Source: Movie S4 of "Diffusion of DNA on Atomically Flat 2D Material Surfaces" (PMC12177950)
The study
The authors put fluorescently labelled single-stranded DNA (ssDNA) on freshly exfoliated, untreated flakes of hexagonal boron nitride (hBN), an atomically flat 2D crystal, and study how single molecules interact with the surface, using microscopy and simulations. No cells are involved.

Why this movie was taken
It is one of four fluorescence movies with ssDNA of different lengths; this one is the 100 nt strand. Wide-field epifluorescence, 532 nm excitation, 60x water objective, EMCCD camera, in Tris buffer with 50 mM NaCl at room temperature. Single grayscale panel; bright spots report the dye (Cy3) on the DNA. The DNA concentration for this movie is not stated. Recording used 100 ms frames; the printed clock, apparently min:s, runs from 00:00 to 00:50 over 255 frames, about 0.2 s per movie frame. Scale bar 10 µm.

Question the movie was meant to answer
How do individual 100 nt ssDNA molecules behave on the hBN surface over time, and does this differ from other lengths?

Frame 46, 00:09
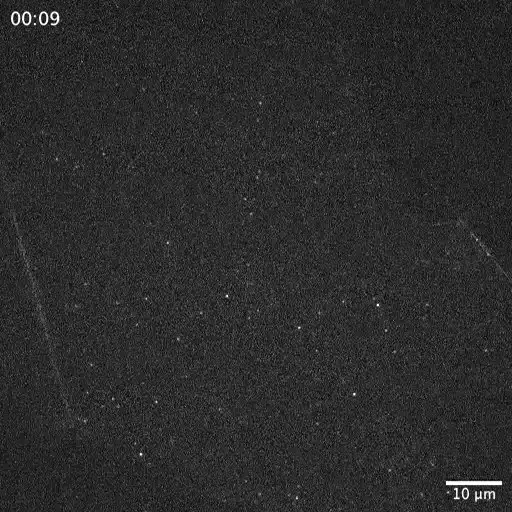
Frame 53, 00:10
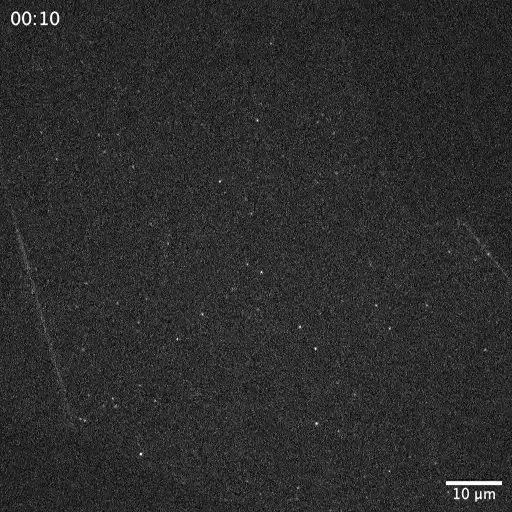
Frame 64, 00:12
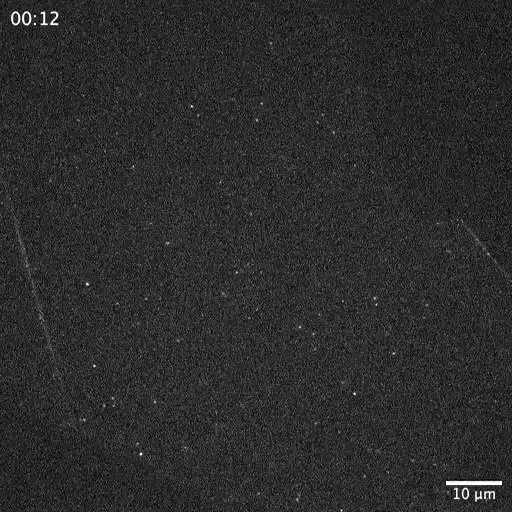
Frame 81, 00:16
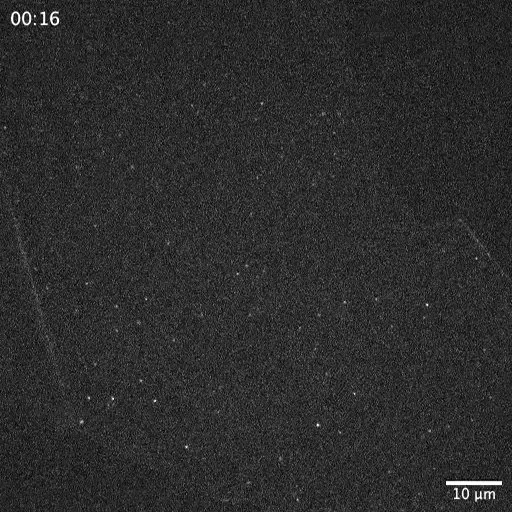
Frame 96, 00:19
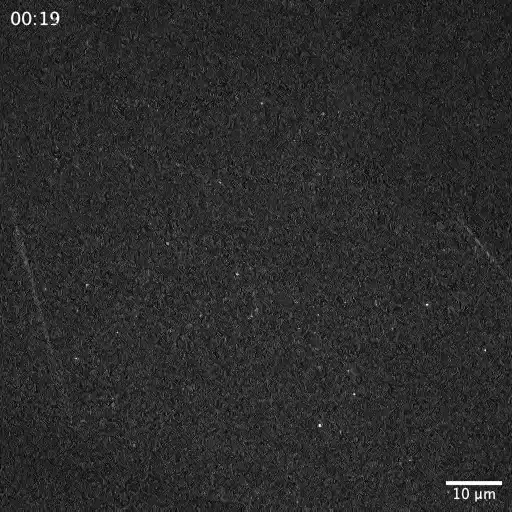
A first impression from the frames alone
Long-pinned strands shift by about half a micrometre and settle again. The right-hand strand holds one position from about 00:07 to 00:30, then appears about 0.5 µm away by 00:34 and stays there to about 00:48. The brighter pair member shifts by a similar amount and in a similar direction between about 00:27 and 00:34. Sites below the centre and in the lower middle do not shift, which argues against stage drift. This resembles escape from one trap and capture in another, with dwell times of tens of seconds. A shared direction in two strands may be chance, or may reflect a local crystal direction or local flake movement.

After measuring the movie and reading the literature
Stuck DNA strand moves half a micrometre
One DNA strand stuck on the crystal for about 25 seconds faded for about 3 seconds and reappeared half a micrometre away for another 15 seconds, which fits the trap-to-trap wandering already described for this surface; its neighbour crept on its own rather than jumping with it.

DNA strands on boron nitride sit still, then move. The first reader saw two long-pinned 100 nt strands shift by about half a micrometre in a similar direction and suggested escape from one trap and capture in another, perhaps guided by the crystal. One of the two does this.

The right-hand strand sits near y = 304.3-304.9 px until frame 139 and near 307.4 px from frame 188, a shift of about 0.5 µm, with drift of about 0.15 px over that interval. It is not a single jump: the strand edges along, is almost dark from frame 155 for about 3 s, is glimpsed in between, then settles. The two sites are not seen as two lit spots; one frame of 255 is borderline. The second strand creeps over several seconds, starting earlier, and later goes back.

The measurements that limit the reading are these. Light in the dark interval falls to a tenth to a quarter, so the journey itself was not followed. Neighbouring tracks show weak, non-significant shared motion (p = 0.08). The traps cannot be seen.

In favour of one relocating molecule, an unrelated long-lived spot appearing there by chance is expected only 0.006 times, if arrivals are uniform. Elsewhere, 15 of 108 ended tracks restart 1.2-4 px away against 0.6 by chance, and 26 restart in place. Sticky patches could explain part of that. In favour of coincidence between the two strands, their directions differ by 53 degrees, aligned neighbouring pairs of movers are no commoner than chance (5 against 5.5, p = 0.65), and moves of this size are frequent: 27 of 65 tracks moved over 2.2 px.

The source paper already describes pauses at edges and in mid-terrace, models them as temporary trapping, and plots trap times for 7 and 15 nt. Its 100 nt data are mean displacement, track lengths and spot counts. This event is an unremarked example. Emitters on boron nitride in organic solvent show the same trapped and hopping pattern, and another dye on DNA on this crystal has broad dark times.

As a by-product, hops at 35 nt (78) and 15 nt (38) follow three axes near the flake-edge directions, while 77 hops at 100 nt do not. This shows that the direction test works and speaks against lattice guidance here. With one flake per length, and too few hops at 7 nt, a length effect is untested.

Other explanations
1. Replacement by another strand (about 10%). For: dark phase and low flux. Against: chance expectation 0.006, intermediate positions. Weak point: that chance assumes uniform arrivals; a locally sticky patch would raise it, and the excess of nearby restarts could partly come from such patches. The surface-wide arrival rate cannot settle this.
2. Dye dark state coinciding with a move: compatible with the best explanation. For: 6 of 12 fixed sites had a dark run of at least 10 frames followed by light, though 4 of these include a run from the movie's first frames that may be first arrival or settling.
3. Two anchor points of one strand without centre-of-mass travel (about 3%). Against: 100 nt contour length of about 60-70 nm (established knowledge) is far below 0.5 µm.
4. Stage drift or local flake movement (under 2%). Against: drift about 0.15 px, and (394, 327), beside B, immobile.
5. Correlated hop or shared local crystal direction (about 3%). Against: 53 degrees apart, pair test p = 0.65, no sixfold preference in this movie (R6 = 0.05, 77 hops, p = 0.83). For: weak coherence, p = 0.08.

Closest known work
Nearest: PMC12177950 (source, opened): same system, same stop-and-move behaviour, trap-escape model and trap-time plots. What is left is only this particular 100 nt example and its dark gap. 
PMC10533396 (opened, passages): solvent molecules hop between native hBN surface defects, with trapped and hopping components, some activations over a minute; same pattern, but defect emission in organic solvent rather than labelled DNA. 
PMC13195644 (opened, passages): ATTO647N-ssDNA on hBN blinks with broad dark times and cites the source for defect-mediated diffusion; supports the dark-state rival, different dye.

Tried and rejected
Drift or flake shift: rejected. Defocus: rejected. Repeated frames: none (smallest frame-to-frame difference 15). Single clean step: rejected for A and B. Two spots lit together: not seen; frame 147 borderline. Neighbour coherence: not significant but near (p 0.08); aligned mover pairs: none in excess (p = 0.65). Chance arrival of another strand: 0.006 expected under uniform arrival. Sixfold hops in this movie: absent, while the same measurement finds them in the 35 and 15 nt movies; R4 small there (0.06, 0.15). Corrected from the first draft: the A-B angle is 53 degrees, not about 40; A was not in the 65-track set.

